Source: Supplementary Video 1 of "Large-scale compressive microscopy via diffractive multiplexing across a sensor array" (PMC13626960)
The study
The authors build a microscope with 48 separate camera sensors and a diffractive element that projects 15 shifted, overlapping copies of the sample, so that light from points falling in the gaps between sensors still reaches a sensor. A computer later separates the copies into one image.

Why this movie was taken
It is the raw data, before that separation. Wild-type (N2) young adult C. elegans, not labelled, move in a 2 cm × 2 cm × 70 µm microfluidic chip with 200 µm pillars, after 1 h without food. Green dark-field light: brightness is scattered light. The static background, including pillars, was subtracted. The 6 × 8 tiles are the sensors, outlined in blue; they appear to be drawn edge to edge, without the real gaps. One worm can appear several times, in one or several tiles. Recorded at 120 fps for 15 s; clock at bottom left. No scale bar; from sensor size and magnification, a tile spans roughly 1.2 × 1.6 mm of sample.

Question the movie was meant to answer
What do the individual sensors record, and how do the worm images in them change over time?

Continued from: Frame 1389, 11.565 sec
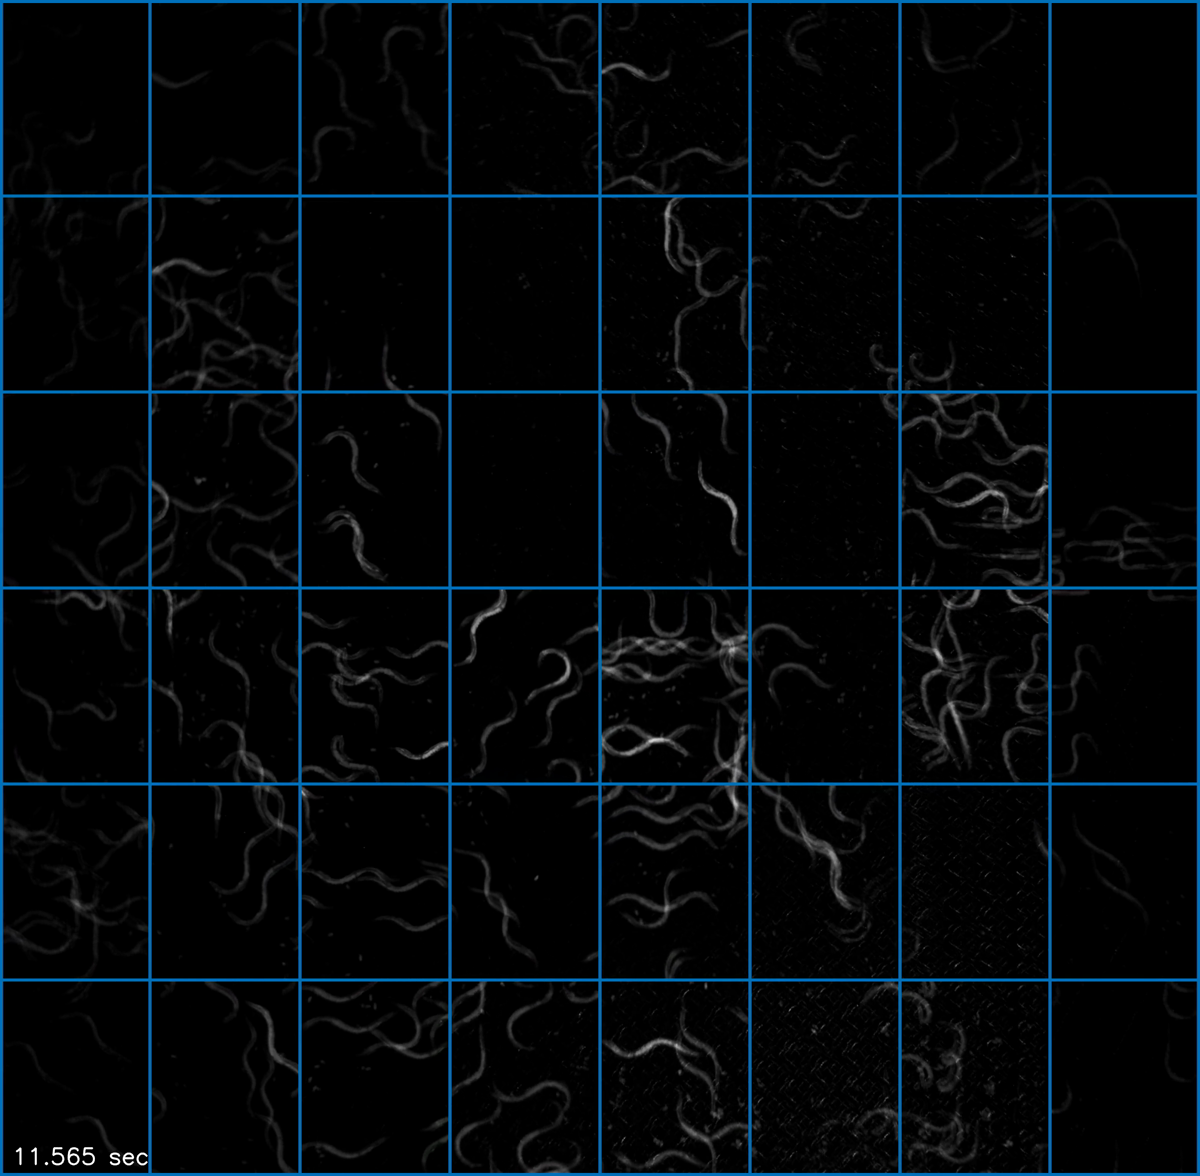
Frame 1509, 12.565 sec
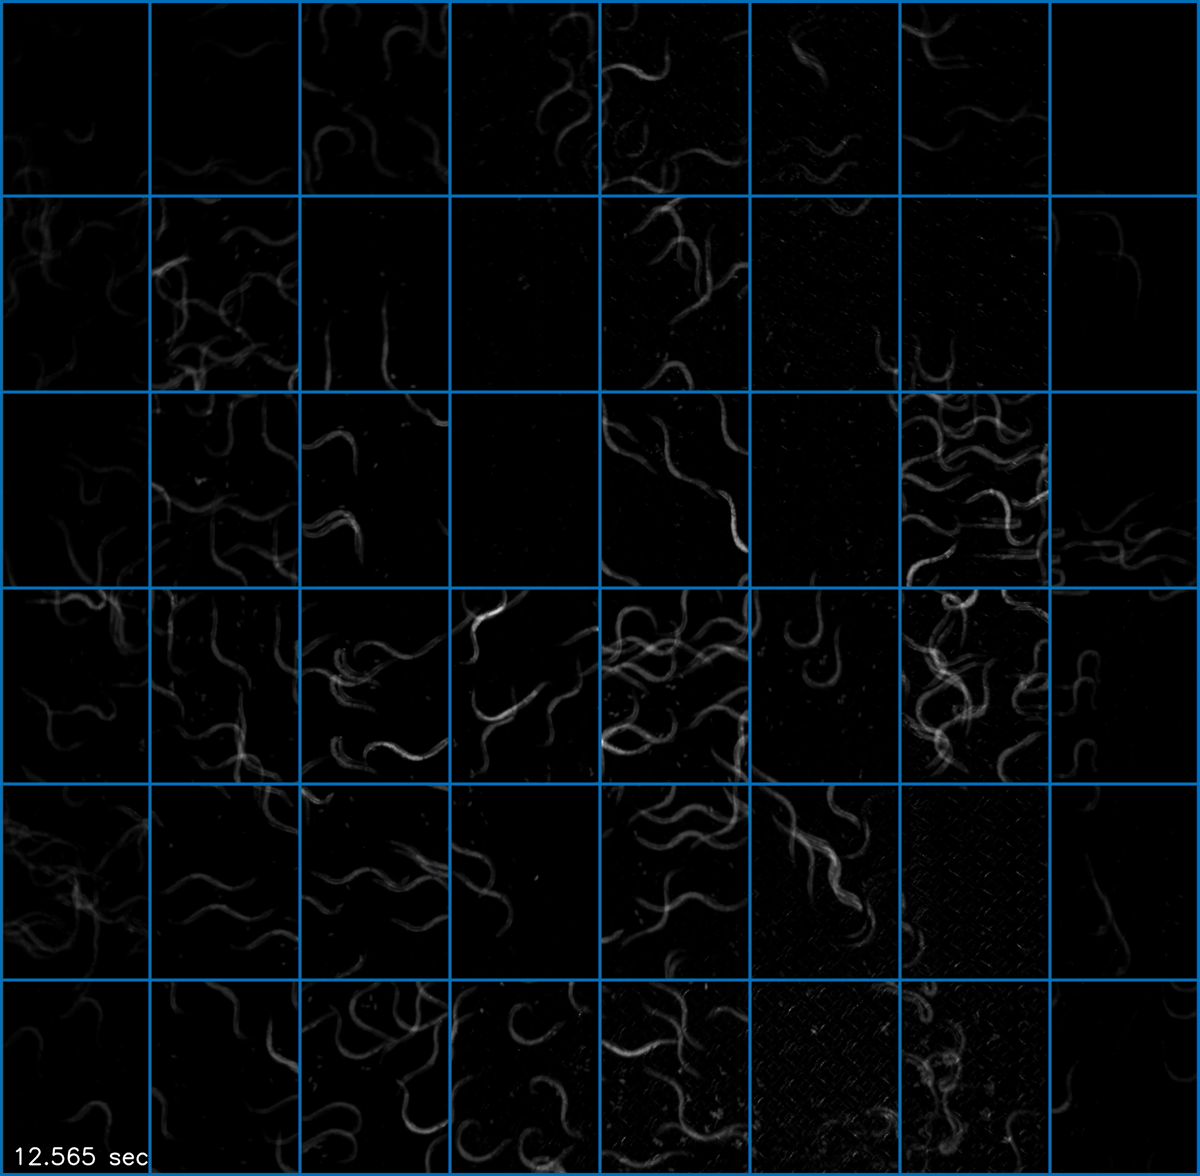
One worm makes an unusually deep alternating bend while another pulls out of a hook. In the fourth row, sixth tile, paired outlines send their leading ends over the crest, then bend them the opposite way by about 12.1 s, so the ends turn sharply upward. The trailing arms follow into this new trough and leave matching J shapes. Because the second bend is opposite in sign to the crest, a large swing from one muscle band to the other explains this near-reversal of heading.

In the fourth row, fourth tile, the bright worm draws its hooked trailing end straight within about 0.3 s as it advances, then bends the opposite end into a shallow hook, as a new wave starting at the front would.

In the third row, fifth tile, the fast run ends: the bright worm advances until about 12.2 s and then stands almost still. The third-row, third-tile arches travel on by roughly 0.2 mm, fitting a deep undulation, and the hooks around the second row, seventh tile, open into U shapes.

The bright body in the second row, second tile, slides toward the sensor edge at roughly 0.3 mm/s, faster than before. The lower waves in the first row, fifth tile, stay nearly still.

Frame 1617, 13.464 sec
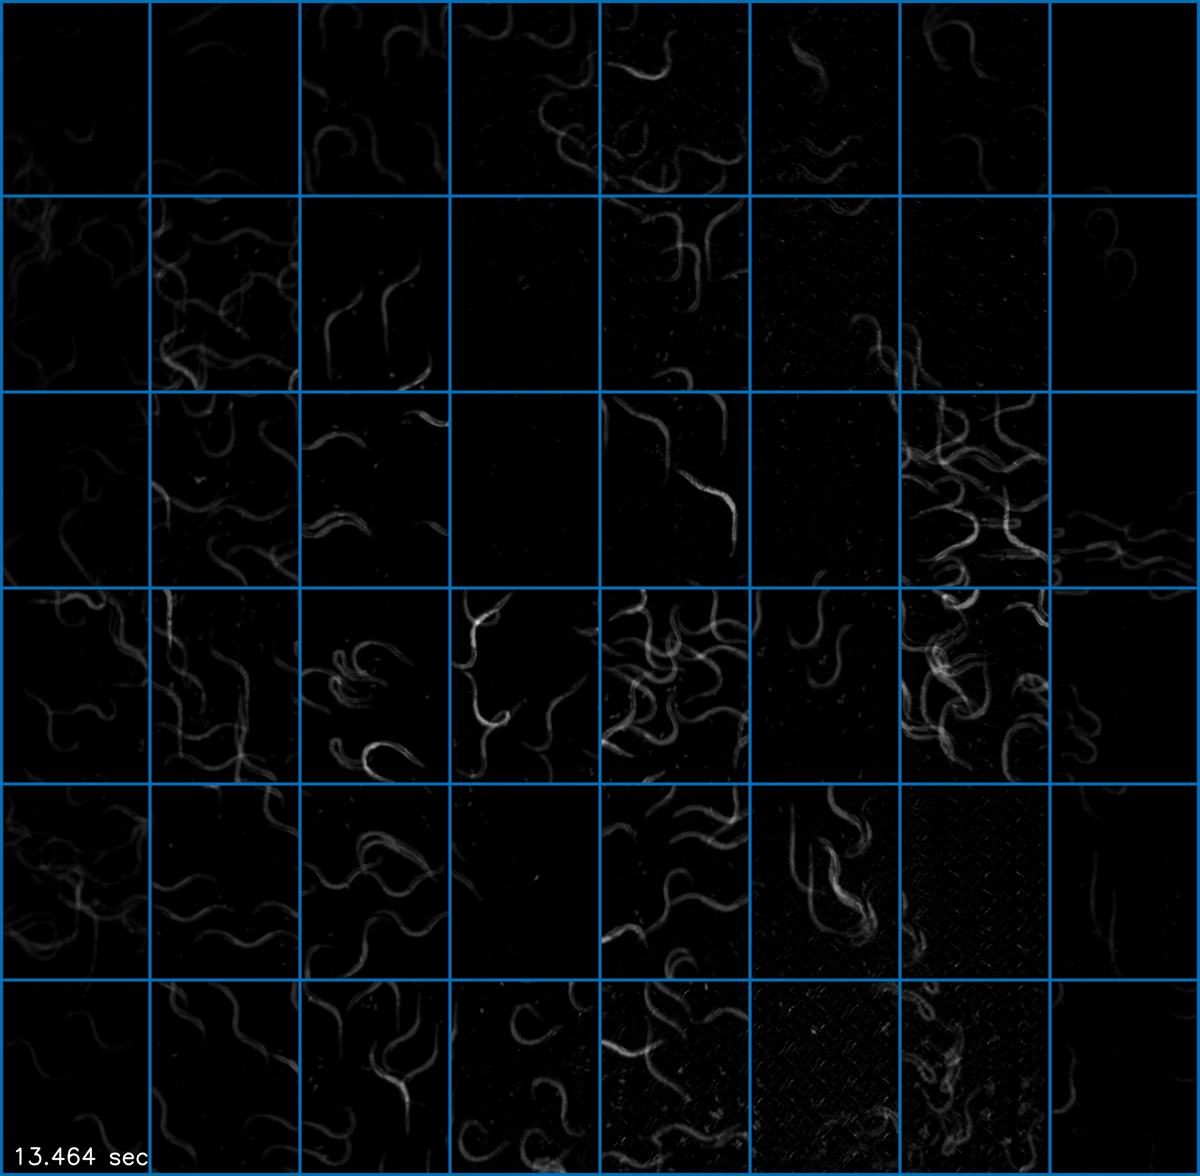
One worm bends sharply while others thread through bends they already hold. In the fourth row, third tile, two outlines change in step from shallow waves to deep arches, mostly after about 13.0 s, so strong one-sided contraction probably now outweighs the alternating wave; an omega-like turn remains undecided.

In the fourth row, fourth tile, the bright worm draws its long arm into the trough by roughly 0.4 mm as its other end extends upward, leaving a small hook at the rear. The second-row, third-tile pair advances at about 0.4 mm/s, with both front ends bending the same way as their rear ends enter view, as copies of one forward run should.

In the third row, fifth tile, the bright worm that had run toward the sensor edge switches direction. From about 12.6 s the same body slides back along its own bends at roughly 0.4 mm/s, and its front end is drawn back into view by about 13.4 s. This is probably a reversal, though the head cannot be seen.

The bright curve in the first row, fifth tile, only creeps, by about 0.1 mm.

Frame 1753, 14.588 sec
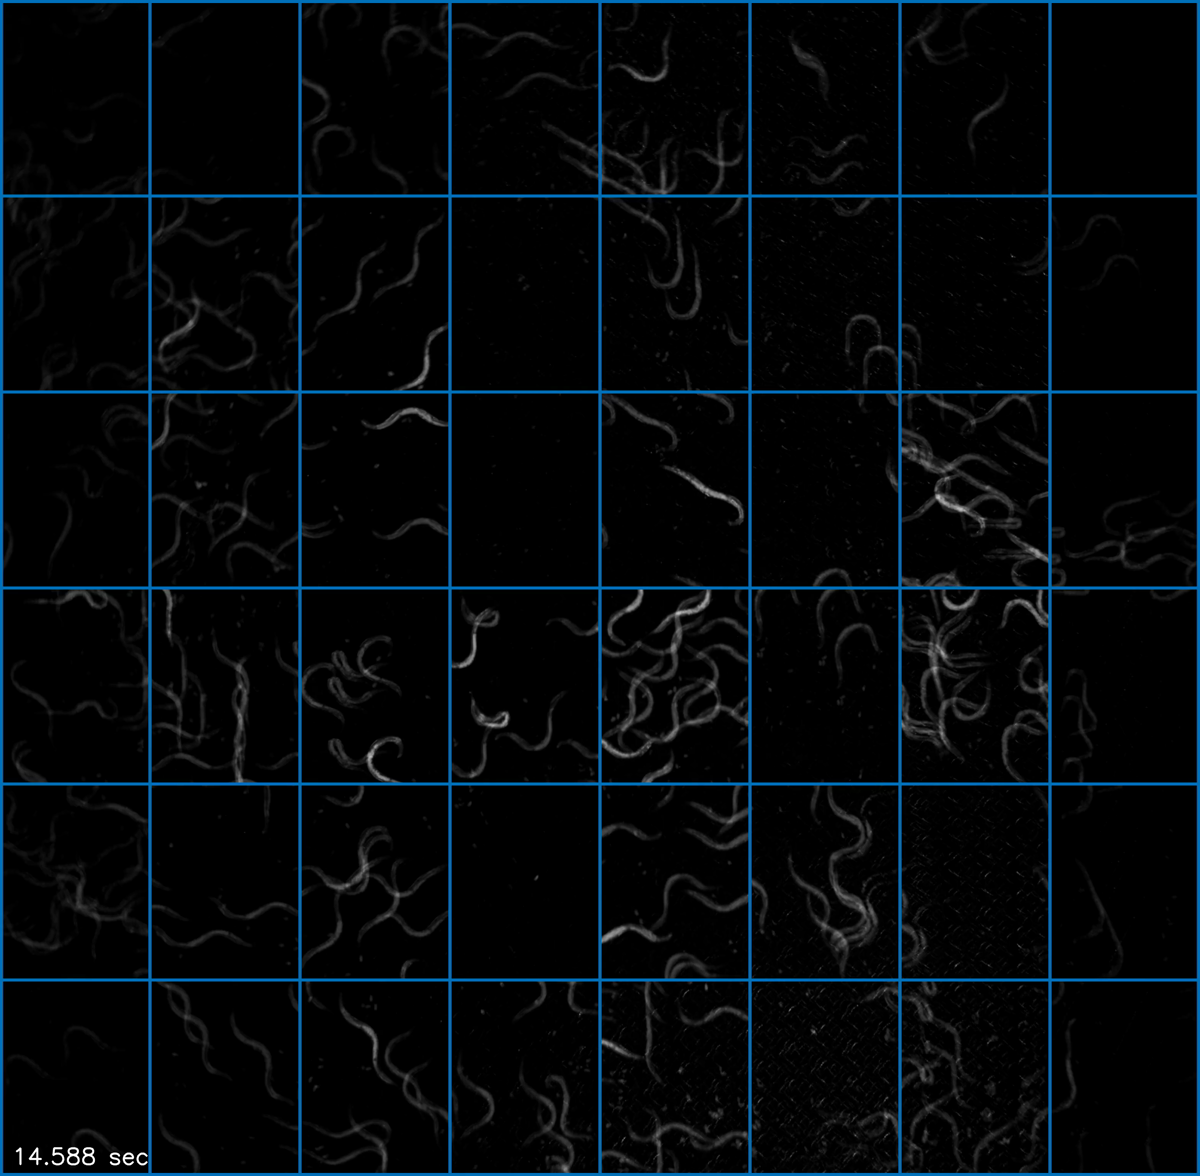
One worm leaves its turn by alternating its bend. In the fourth row, sixth tile, both J shapes become an S by about 14.0 s, then an inverted U as the upper end arches over and the old hook is drawn out. The opposing muscle band has probably taken over at that leading end; the paired change fits copies.

In the fourth row, third tile, the arches tighten into C shapes as their long arms draw in. This supports a sharp turn, but neither closes into a clear omega. In the fourth row, fourth tile, the bright worm switches direction: its former front end draws back by roughly 0.2–0.3 mm while the hooked rear end folds along the body, and a matching outline above does the same. Strong one-sided contraction near that end probably guides the body into a hairpin.

In the third row, fifth tile, the bright body backs away further, now at only about 0.1–0.25 mm/s, and its fainter neighbour retracts too. A slowing reversal remains likely, though the head is unseen. Outlines in the third row, third tile, still travel at roughly 0.3–0.4 mm/s, while the bright curve in the first row, fifth tile, remains still.

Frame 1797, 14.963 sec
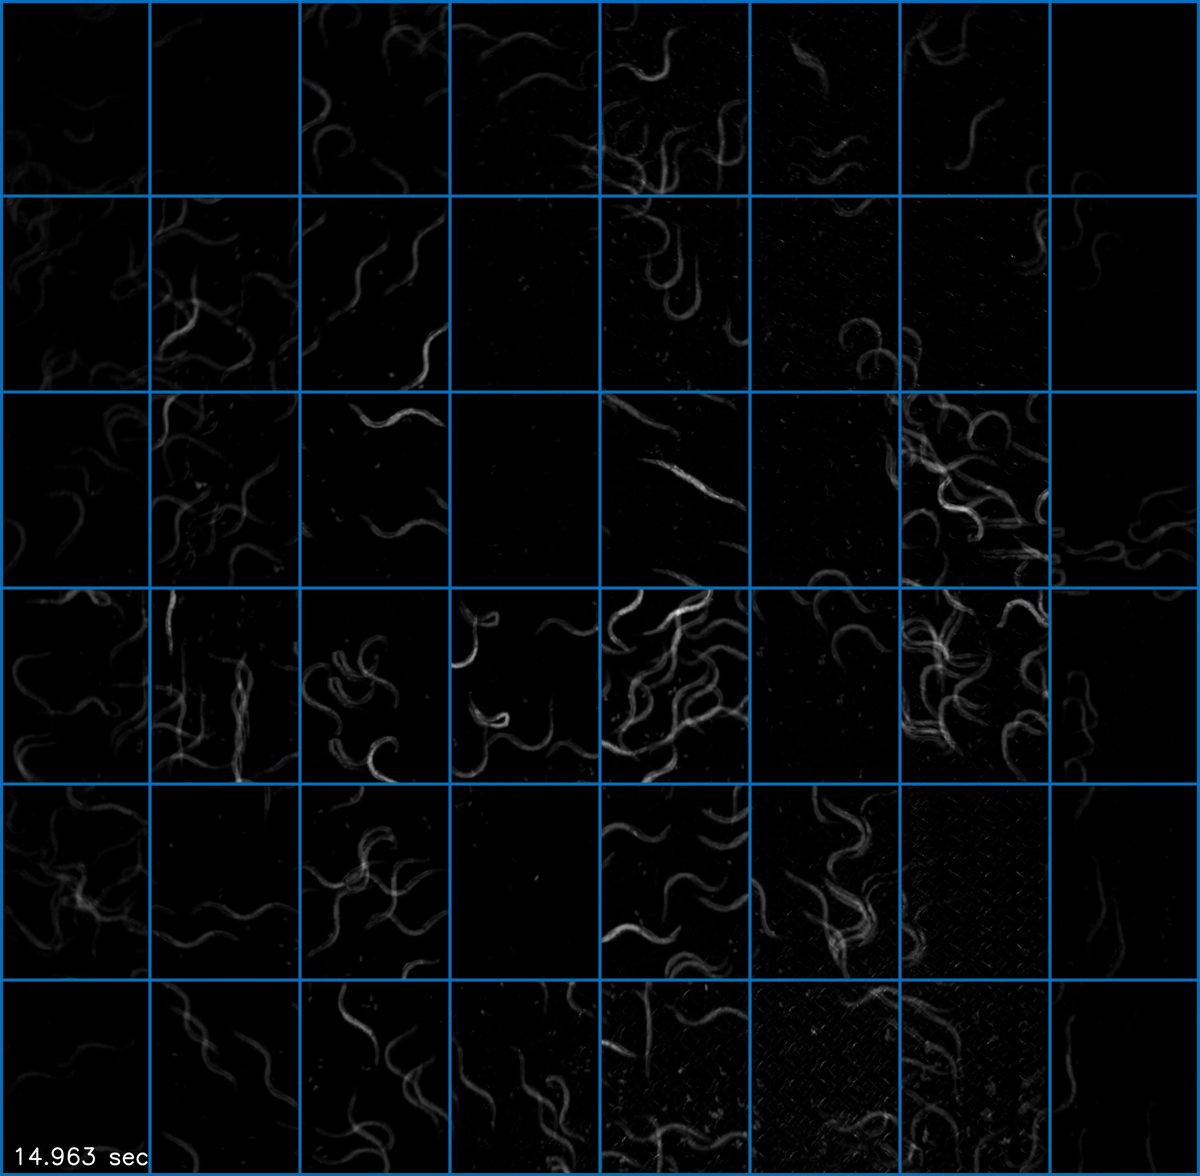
One worm holds a tight fold while another straightens out of a bend. In the fourth row, fourth tile, the matching hairpins and the arms behind them change little. Contraction of one muscle band probably keeps one end folded, and the worm has not yet slid out, so the new heading is still open.

In the third row, fifth tile, the bright worm's hook opens within about 0.2 s while its other end advances by roughly 0.2 mm; its fainter neighbours straighten with it, as copies should. The hooked end has probably lost its one-sided contraction. My "slowing" reading no longer holds, though which end is the head remains unknown.

The third-row, third-tile outlines keep advancing at about 0.4 mm/s, both adding a counterbend in front, so alternating activity sustains that run. In the second row, sixth tile, arches round into near-rings, possibly a new turn. The C shapes in the fourth row, third tile, are held, and the bright curve in the first row, fifth tile, stays still, so turns, runs and pauses coexist to the end.

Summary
Each worm moves by bending: its dorsal and ventral muscle bands contract alternately, and the bend travels along a pressurised body held nearly flat by the shallow chip. No nerve or muscle is visible here, so the control behind this is inferred from other work. Throughout the 15 s, worms mixed runs, sharp turns and pauses without any shared rhythm. Running worms threaded through bends that hardly shifted, which indicates little slip, mostly at 0.3–0.5 mm/s. One worm unfolded from a hairpin at 0–2.8 s, and another coiled at about 4.3 s and opened by 4.75–5.2 s. One bright worm can be followed through a whole reorientation: its travel switched direction at about 5.8 s, it slid into a tightening fold until about 9.2 s, slipped out at about 10.2 s, ran until about 12.2 s, then switched direction again at about 12.6 s. One animal held one posture until about 7.3 s and then extended. Tight bends were still being held or formed at 14.6–15.0 s. Which end was the head was not visible, so forward and reverse often stayed undecided.

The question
The movie answers this partly. Each sensor records a crowded local scene in which whole or cut-off worm outlines overlap. Similar outlines bend and shift together, as copies of one animal should: the third-row, fourth-tile stack at 3.522 s, the two fourth-row, seventh-tile near-rings opening together at about 6.1 s, and the matching end folds in the fourth row, fourth tile, at 14.963 s. The same separations, about 0.2 mm and about 0.9 mm, recur between outlines in several sensors, as a fixed diffractive pattern would produce. As worms move, outlines cross sensor edges and tiles fill or empty; the third-row, fourth tile is full at 0 and 3.522 s but empty from about 6.7 s. Brightness also varies between tiles, and the first-row, eighth tile shows no worm throughout. The raw frames alone do not establish the number of worms, which copies share a source, or whether crossings are contacts. The authors' reconstruction of the same recording (Supplementary Video 2) does show the bright folding worm and the first hairpin each as a single animal.

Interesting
1. Stillness and confinement looked alike at first. The first-row, sixth-tile arcs held one posture from 0 to about 7.3 s, whereas the folded bodies in the third row, eighth tile, kept sliding within a looped outline that stayed in place. The first could be a pause or part of a quiescent bout, although such bouts last minutes in microfluidic chambers (PMC6834590); the second may be worms guided by a wall or post near the chip edge. Confidence in the postures is high; in either cause, low. Recording longer, testing arousal and overlaying the chip's walls would separate these.

2. Runs at 0.3–0.5 mm/s with little slip resemble crawling on plates, about 0.5 mm/s, more than swimming in open fluid, about 0.12 mm/s; posts at a suitable spacing can raise speed above 1.3 mm/s (PMC2430527). The shallow chip and pillars may therefore give the body purchase without reaching that fastest gait. Confidence is moderate, because the scale is approximate. Tracking reconstructed worms in chips with different pillar spacing or none would test this.

3. Worms left hairpins by threading their bodies through a nearly fixed apex (1.4–2.8 s and 9.2–10.8 s). Successive segments may contract at one place, or a pillar may hold the bend. Confidence in the threading is high; in the cause, low. Curvature maps aligned with pillar positions, plus muscle calcium imaging, could distinguish these.

